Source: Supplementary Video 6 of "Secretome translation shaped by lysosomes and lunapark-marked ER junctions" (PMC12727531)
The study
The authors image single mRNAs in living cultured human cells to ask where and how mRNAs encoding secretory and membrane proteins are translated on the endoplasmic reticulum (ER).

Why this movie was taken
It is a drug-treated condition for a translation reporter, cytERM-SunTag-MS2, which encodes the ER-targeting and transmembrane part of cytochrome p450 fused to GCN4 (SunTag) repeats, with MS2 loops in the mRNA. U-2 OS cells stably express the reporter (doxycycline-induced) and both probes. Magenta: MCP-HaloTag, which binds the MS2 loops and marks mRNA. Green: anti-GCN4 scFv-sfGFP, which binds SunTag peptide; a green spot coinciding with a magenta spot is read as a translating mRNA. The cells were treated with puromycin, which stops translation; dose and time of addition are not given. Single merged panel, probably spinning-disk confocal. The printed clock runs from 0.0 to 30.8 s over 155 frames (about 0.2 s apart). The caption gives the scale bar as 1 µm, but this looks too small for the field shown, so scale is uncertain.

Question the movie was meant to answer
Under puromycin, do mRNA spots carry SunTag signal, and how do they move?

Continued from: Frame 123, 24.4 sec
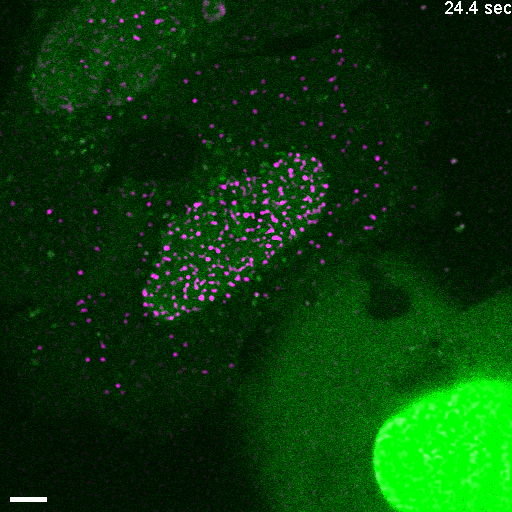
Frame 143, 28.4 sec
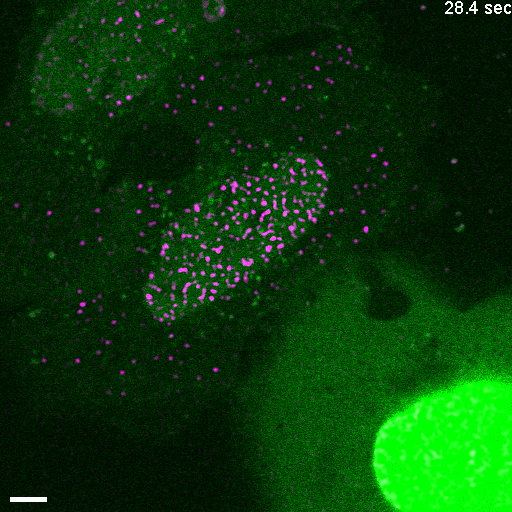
The reporter mRNAs remain essentially untranslated, and this longer interval again separates held from roaming ones. Above the nucleus most have rearranged over 4 s, yet the mRNA that kept its site there before still holds it. So do the far-out one and two by the nuclear edge facing the scFv-rich neighbour, so retention of many seconds continues without detectable SunTag. Beside the opposite flank, the mRNA lying over a small scFv spot stays until about 28 s and then parts from it, while the scFv spot remains. Their separate arrival and departure make translation an unlikely reading of that overlap.

Beyond the upper nuclear end, toward that neighbour, a bright, slightly elongated MCP spot stays at nearly the same site from about 27.0 s. It lies where two mRNAs sat close together at the start, so it may be an overlap or slow particles near one another. Its brightness alone does not show an mRNA assembly.

In the central nucleus, the long-edge site stays occupied, as do about 30 others through the 4 s. Near the opposite edge, particles outline a small ring at 26.4 s and again at 28.4 s, at a site that holds MCP signal at many steps in between; they may be gathering around a fixed body, though earlier rings proved fleeting. No export is resolved.

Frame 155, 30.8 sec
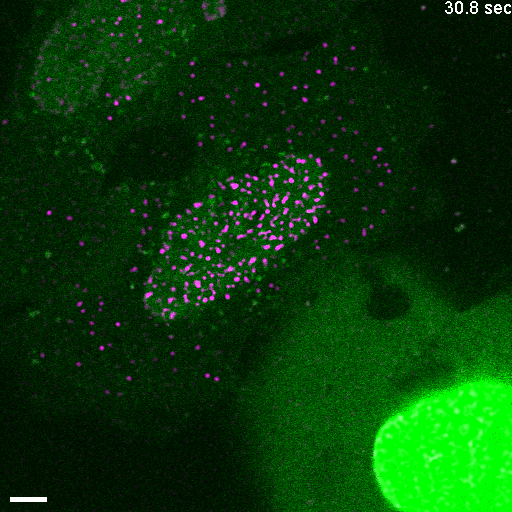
The reporter mRNAs show no convincing translation to the end: no cytoplasmic MCP spot gains a lasting scFv partner. The bright, elongated spot beyond the upper nuclear end, toward the scFv-rich neighbour, ends as two fainter spots side by side, so overlap of two slow mRNAs now explains it better than an assembly. Above the nucleus most mRNAs rearrange again, while the held one there, the far-out one and those by the nuclear edge facing that neighbour barely move.

In the central nucleus, the small ring near that edge has closed into an elongated focus at the same site, so RNA is held there, but a body with particles around it is not supported. The long-edge focus persists too, as one of many held nuclear sites; tethered transcripts remain possible for some of them. No export was resolved.

Over 30.8 s, then, the mRNAs lack convincing SunTag and most move diffusively, as expected if puromycin released their nascent chains. A minority is held by something that needs no detectable nascent chain. Whether that is the ER, and how much puromycin freed the rest, would need an ER marker and untreated cells.

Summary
U-2 OS cells export reporter mRNA to the cytoplasm, where ribosomes translate it. The emerging cytochrome p450 segment can then target the nascent chain, with its ribosomes and mRNA, to the ER. SunTag repeats on that chain would collect scFv, and puromycin releases the chain. From 0.0 s the central cell's cytoplasmic mRNAs already appear silent, so the movie shows the blocked state rather than its onset. Through 30.8 s, MCP spots overlap scFv spots hardly more often than chance predicts (about 1% of them). The two longest overlaps, at about 15–20 s and 22–28 s on opposite nuclear flanks, involve scFv spots that were there first and that part from the mRNA, so passing scFv-bearing bodies explain them better than translation. Most mRNAs change position between 0.2 s frames without a shared direction, as diffusion would produce. Taking the scale bar as 5 µm, which matches the pixel size of the companion movies, their mean squared displacement is about 0.35 µm² in 1 s. A minority stays nearly fixed for many seconds: one far out in the cytoplasm, one above the nucleus, and others beside the nuclear edge. Pairs and streaks mostly dissolve, including the bright spot of about 15–17 s, which resolved into two mRNAs. Nuclear MCP particles are less mobile: about 30 sites, the larger long-edge focus among them, are occupied for most of the movie while other particles reshuffle. No export is resolved.

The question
Under puromycin, cytoplasmic mRNA spots in the central cell carry no convincing SunTag signal, and most move diffusively while a few are held. The movie answers both parts descriptively. The 0.0, 4.6, 10.4, 17.2 and 30.8 s frames show the missing partners and the far-out spot held in place; the closely spaced frames at 0.0–0.8 s and later show the free movement. By the companion movies' cut-off (0.055 µm² in 1 s), slow mRNAs make up only about a fifth of the time over which mRNAs could be followed. The movie only partly explains the cause, since it has no pre-drug frames and no ER marker. The companion clips of the same reporter, whose captions name no drug, help: a SunTag-positive mRNA stays almost fixed for half a minute, while SunTag-negative mRNAs roam, so silence and free movement also go together where no drug is named. In the companion movies of another secretory reporter with the ER labelled, nearly all categorized mRNAs are slow without puromycin and about nine in ten are fast with it, which supports release by the drug. Low scFv in this cell could still hide weak translation. The few overlapping spots beyond the cell stay fixed and are probably material on the glass.

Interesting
First, some mRNAs stay put without detectable SunTag. They may bind the ER or cytoskeleton independently of nascent chains, or be confined. In COS-7 and U2OS cells, about 35% of non-nuclear mRNA stayed with the ER after puromycin and EDTA, against about 50% in controls [PMC3362647], so ribosome-independent binding is plausible. I am confident that retention occurs, but not of its cause. Tracking with an ER marker, with and without puromycin, and with EDTA extraction or cytoskeletal drugs as further tests, would help.

Second, MCP particles crowd the central nucleus, and many keep their sites. The long-edge focus is notable for its size rather than its persistence. It could be a transcription site, or RNA held at the envelope; about 30 long-lived sites are probably too many to be transcription sites alone, so chromatin or nuclear bodies may retain finished transcripts. Confidence is high for persistence and low for identity. Intron or DNA FISH at the reporter locus, speckle and pore markers, and a transcription inhibitor would separate these. Imaging without doxycycline would show whether the particles are reporter RNA.

Third, a small round body beside the upper neighbour's nucleus has an MCP-rich rim throughout. Its interior holds scFv at about the level of that nucleus and well above the cytoplasm, and the central nucleus shows a similar MCP rim at its lower end, so a micronucleus is more likely than a vesicle that has trapped HaloTag dye. DNA, lamin and lysosome markers would decide.

